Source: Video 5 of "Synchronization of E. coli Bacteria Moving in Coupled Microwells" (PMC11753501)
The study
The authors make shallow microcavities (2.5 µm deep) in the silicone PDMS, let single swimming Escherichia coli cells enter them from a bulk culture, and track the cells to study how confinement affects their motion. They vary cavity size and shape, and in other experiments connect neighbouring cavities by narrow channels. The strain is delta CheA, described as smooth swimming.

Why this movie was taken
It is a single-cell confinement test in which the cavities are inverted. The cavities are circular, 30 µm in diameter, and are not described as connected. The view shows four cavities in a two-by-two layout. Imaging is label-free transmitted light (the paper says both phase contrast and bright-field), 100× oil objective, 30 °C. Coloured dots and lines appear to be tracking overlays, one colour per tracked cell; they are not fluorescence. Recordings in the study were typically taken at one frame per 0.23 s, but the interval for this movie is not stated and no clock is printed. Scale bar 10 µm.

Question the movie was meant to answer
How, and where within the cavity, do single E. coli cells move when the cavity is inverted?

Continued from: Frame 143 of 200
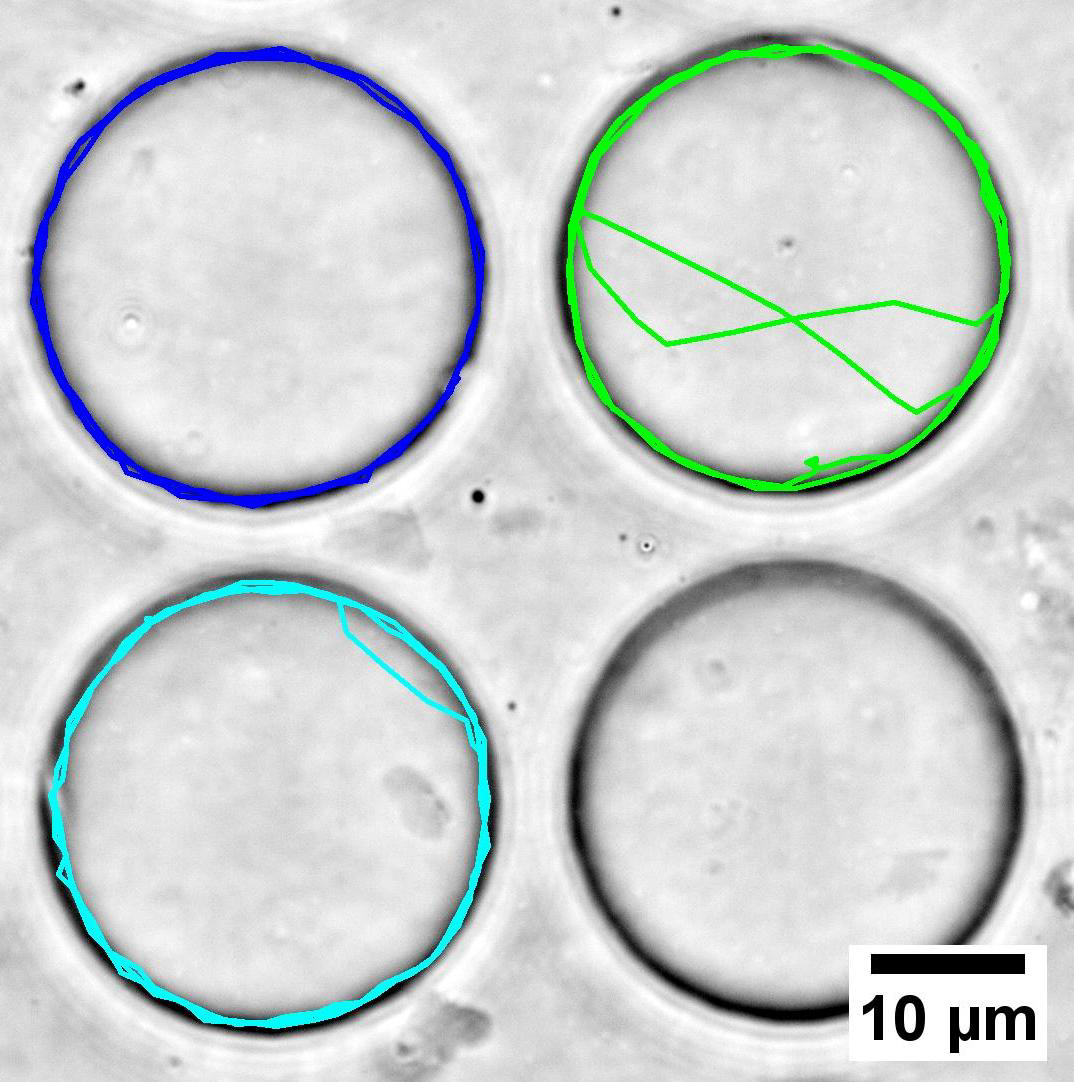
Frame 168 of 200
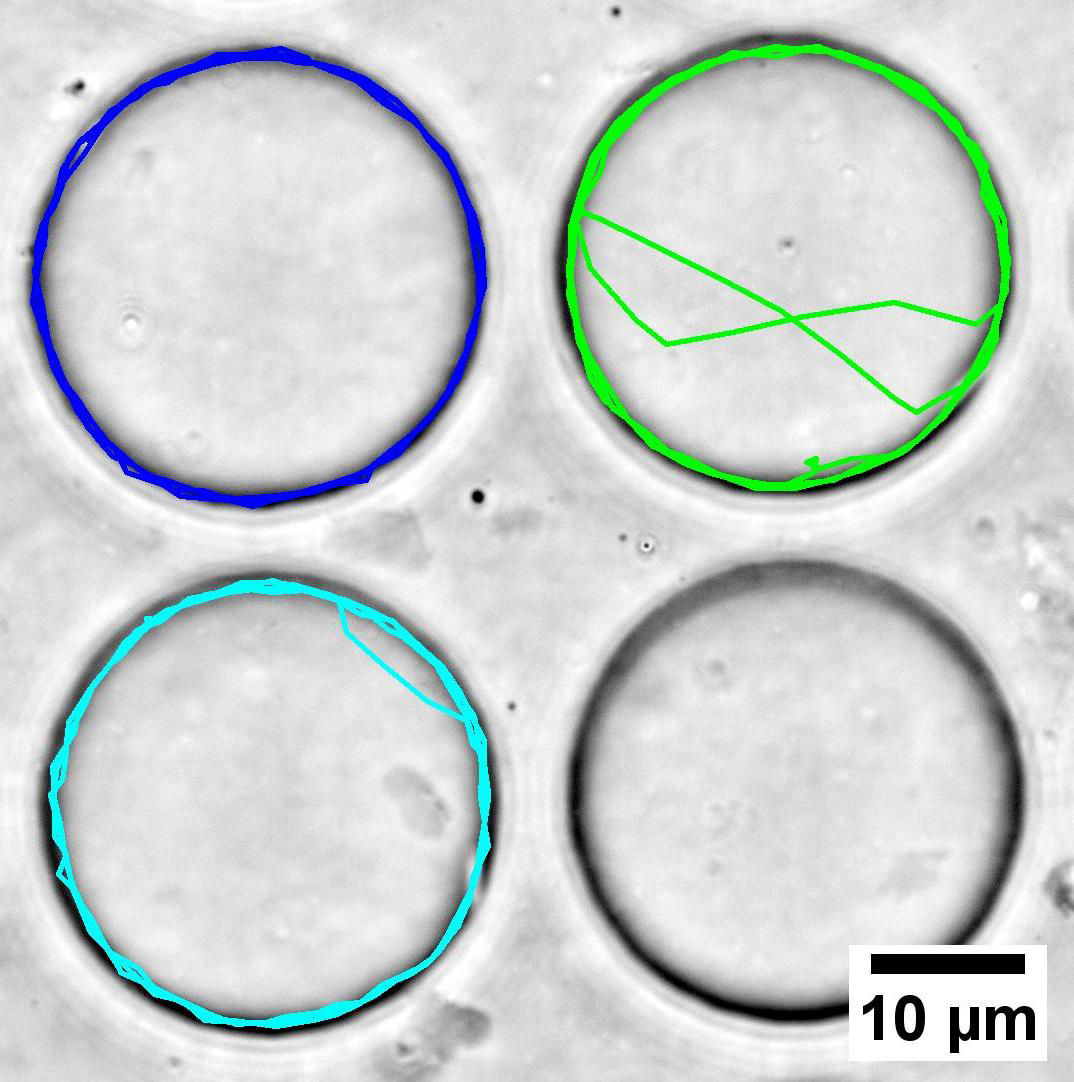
All three E. coli remain captured and keep their headings, so the rim is again the stable state. The reversed cell has now completed about two counterclockwise laps since recapture, still with no return to the interior.

Its faster swimming also persists. It covers about 60 µm in these 25 frames, against about 44 µm for the other counterclockwise cell and 48 µm for the clockwise one. Two cells circling the same way thus differ by over a third, so direction alone does not set speed. Because this cell was slower before its escape, a fixed cell trait is not enough either. Its flagellar bundle may have reassembled more effectively, or it may now run at a different height or gap from the PDMS; none of these is resolved.

The clockwise cell follows the wall through the arc it cut across earlier, without leaving. That favours a transient disturbance of contact or flagella over a wall defect that always ejects swimmers.

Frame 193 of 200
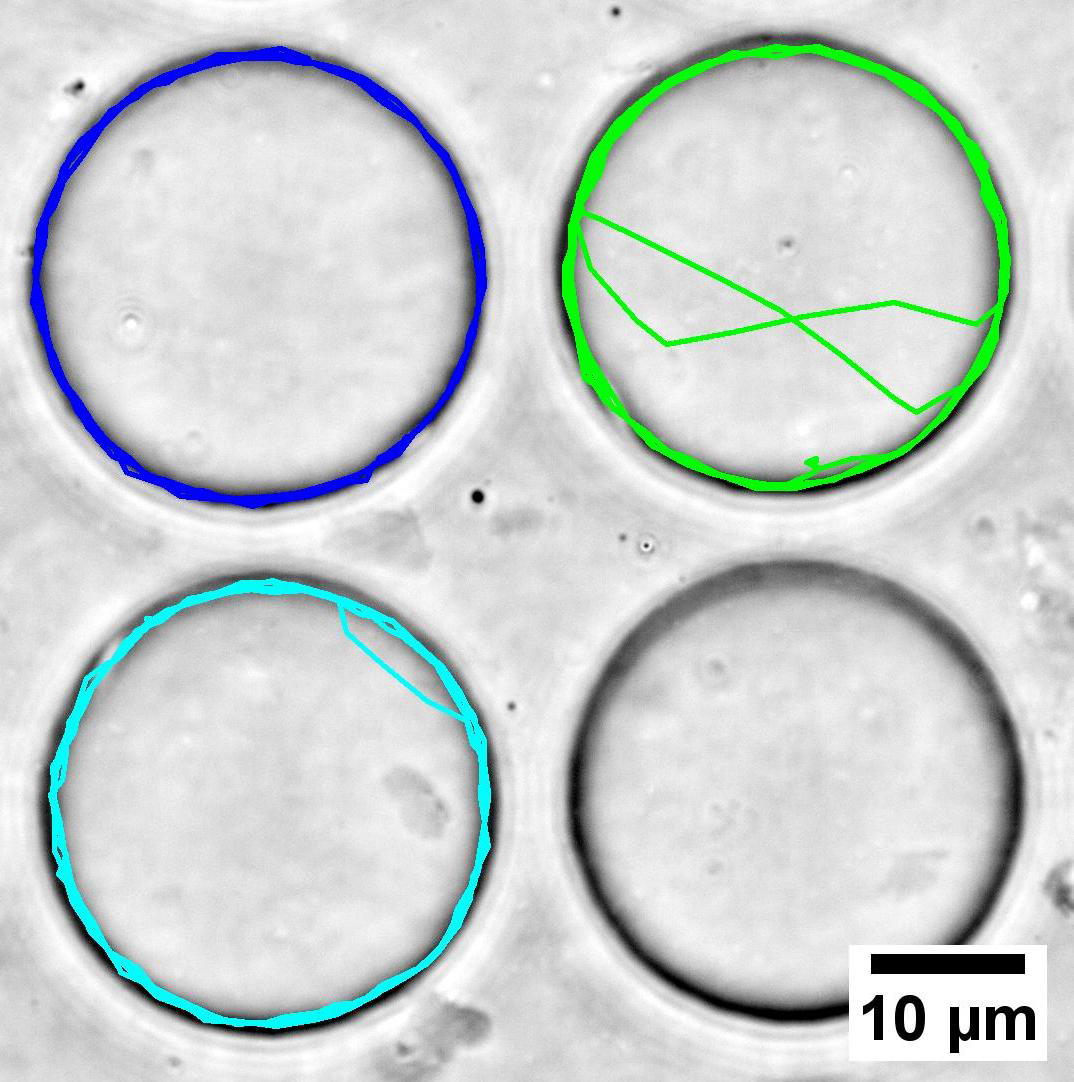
All three E. coli stay captured at the side wall with unchanged headings, two counterclockwise and one clockwise, and none enters the interior. Without CheA-driven tumbles, thrust into the concave wall probably keeps correcting small wobbles, so each circling direction persists until something breaks contact.

The clockwise cell travels a little over half the rim, about 50 µm in 25 frames, without a resolved stall or reversal. The once-reversed cell still appears the fastest, at close to 60 µm, against roughly 45 µm for the other counterclockwise cell. Its higher speed has thus lasted far beyond recapture, which favours a lasting change in bundle or wall gap over a brief burst, though neither is visible.

Both headings remain stable in this inverted geometry, so side-wall capture appears to outweigh any handed turning imposed by floor or roof. Whether inversion shifts that balance needs the upright comparison and more cells.

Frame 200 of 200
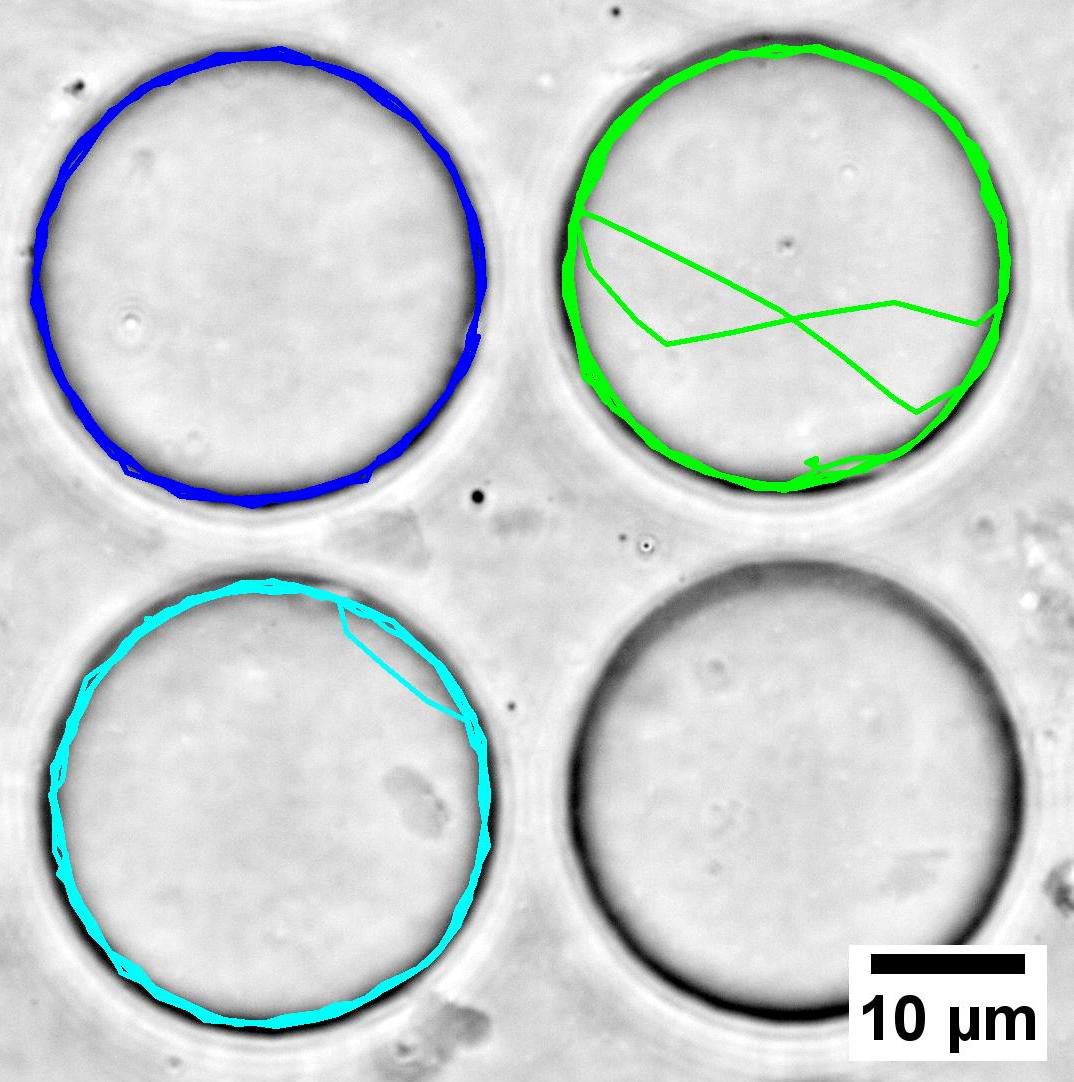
All three E. coli end the movie still captured at the side wall, with two circling counterclockwise and one clockwise. None enters the interior in these last seven frames. Thrust into the concave wall probably keeps each body aligned, and motors lacking CheA-driven switching rarely disturb it.

The once-reversed cell covers about 18 µm, holding its post-recapture pace. The clockwise cell covers about 15-16 µm, still somewhat less, so the earlier speed order is unchanged. It reaches the point where it began its earlier shortcut and is still at the wall, but the movie ends before it follows that arc again. The other counterclockwise cell has slowed: it covers only about 8 µm, roughly 1.2 µm per frame against about 1.8 before frame 188, while its body wobbles slightly off the wall line. Its pace dropped in the same way at the start and then recovered, so a weaker bundle or closer PDMS contact may come and go, though neither is resolved. Slowing does not by itself release a cell from the rim.

Over the movie, rim swimming in this inverted cavity is the dominant but breakable state, with one full escape and one partial one. Both circling directions persist, so inversion imposes no single handedness on these three cells.

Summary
Each E. coli cell is pushed by flagella turned by proton-driven motors. Without CheA, the motors should hold one direction, so tumbles are not expected. In a 2.5 µm deep cavity the surfaces do much of the steering. Thrust presses the rod into the concave side wall, and contact and drag probably keep it aligned there.

All three tracked cells are at the wall in frame 1, two then circling clockwise and one counterclockwise in this view, and all finish a lap by frame 68. Brief stops at frames 37-40 and 52-55 end without reversal. One clockwise cell leaves the wall at frames 74-75, turns abruptly in the interior (79-80), halts at the far wall (82-86), crosses back, and from about frame 93 circles counterclockwise to the end. The other clockwise cell cuts one short chord (112-115) and keeps its direction. At the typical interval of 0.23 s, which is unconfirmed here, the movie would last about 46 s.

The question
In this inverted cavity, single cells swim mostly along the side wall in persistent laps, in either direction. They are clearly away from it (more than about 2 µm) in only about 2-3% of tracked cell-frames, at frames 75-80, 87-92 and around 113. The interior is crossed quickly, without constant-handed circles.

The movie answers how and where these cells move clearly for these three cells (frames 43, 118, 168 and 200). It answers the effect of inversion only partly: there is no matched upright comparison, cell height is unresolved, and three cells cannot exclude a directional bias. Another movie of the study, in a 25 µm cavity not described as inverted, shows a cell circling clockwise in the interior with a radius near 5 µm, so strong handed turning can occur in these devices; size and cell also differ. Mixed directions here show only that inversion does not force one handedness.

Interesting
1. Both departures and both brief stops happened to cells circling clockwise, while counterclockwise runs never left the wall. Floor or roof torque could turn cells rightward in this view, pulling clockwise swimmers off the wall. Against this, the departures were sudden and the first crossing curved left before its sharp right turn. Low confidence: few events. Test: compare escape rates by direction in many upright and inverted cavities, with cell height measured.

2. One cell turned abruptly away from any side wall (79-80) and backed out from the far wall (81-93) despite lacking CheA, and later circled faster (about 60 µm per 25 frames, earlier about 45-53). In other work, jammed E. coli lacking CheY reverse without motor switching, as the bundle destabilises and re-forms (PMC7326100), which could explain the halt and return. The speed change is fairly secure, the cause a guess. Test: label flagella and image fast; deleting CheY would check for residual switching.

3. The cell moved at least twice as fast in the interior as along the rim (about 4-5 against 2 µm per frame), suggesting that side-wall drag limits circling. Moderate confidence: few steps, one cell. Test: measure speed against wall distance in cavities of different depth and diameter.

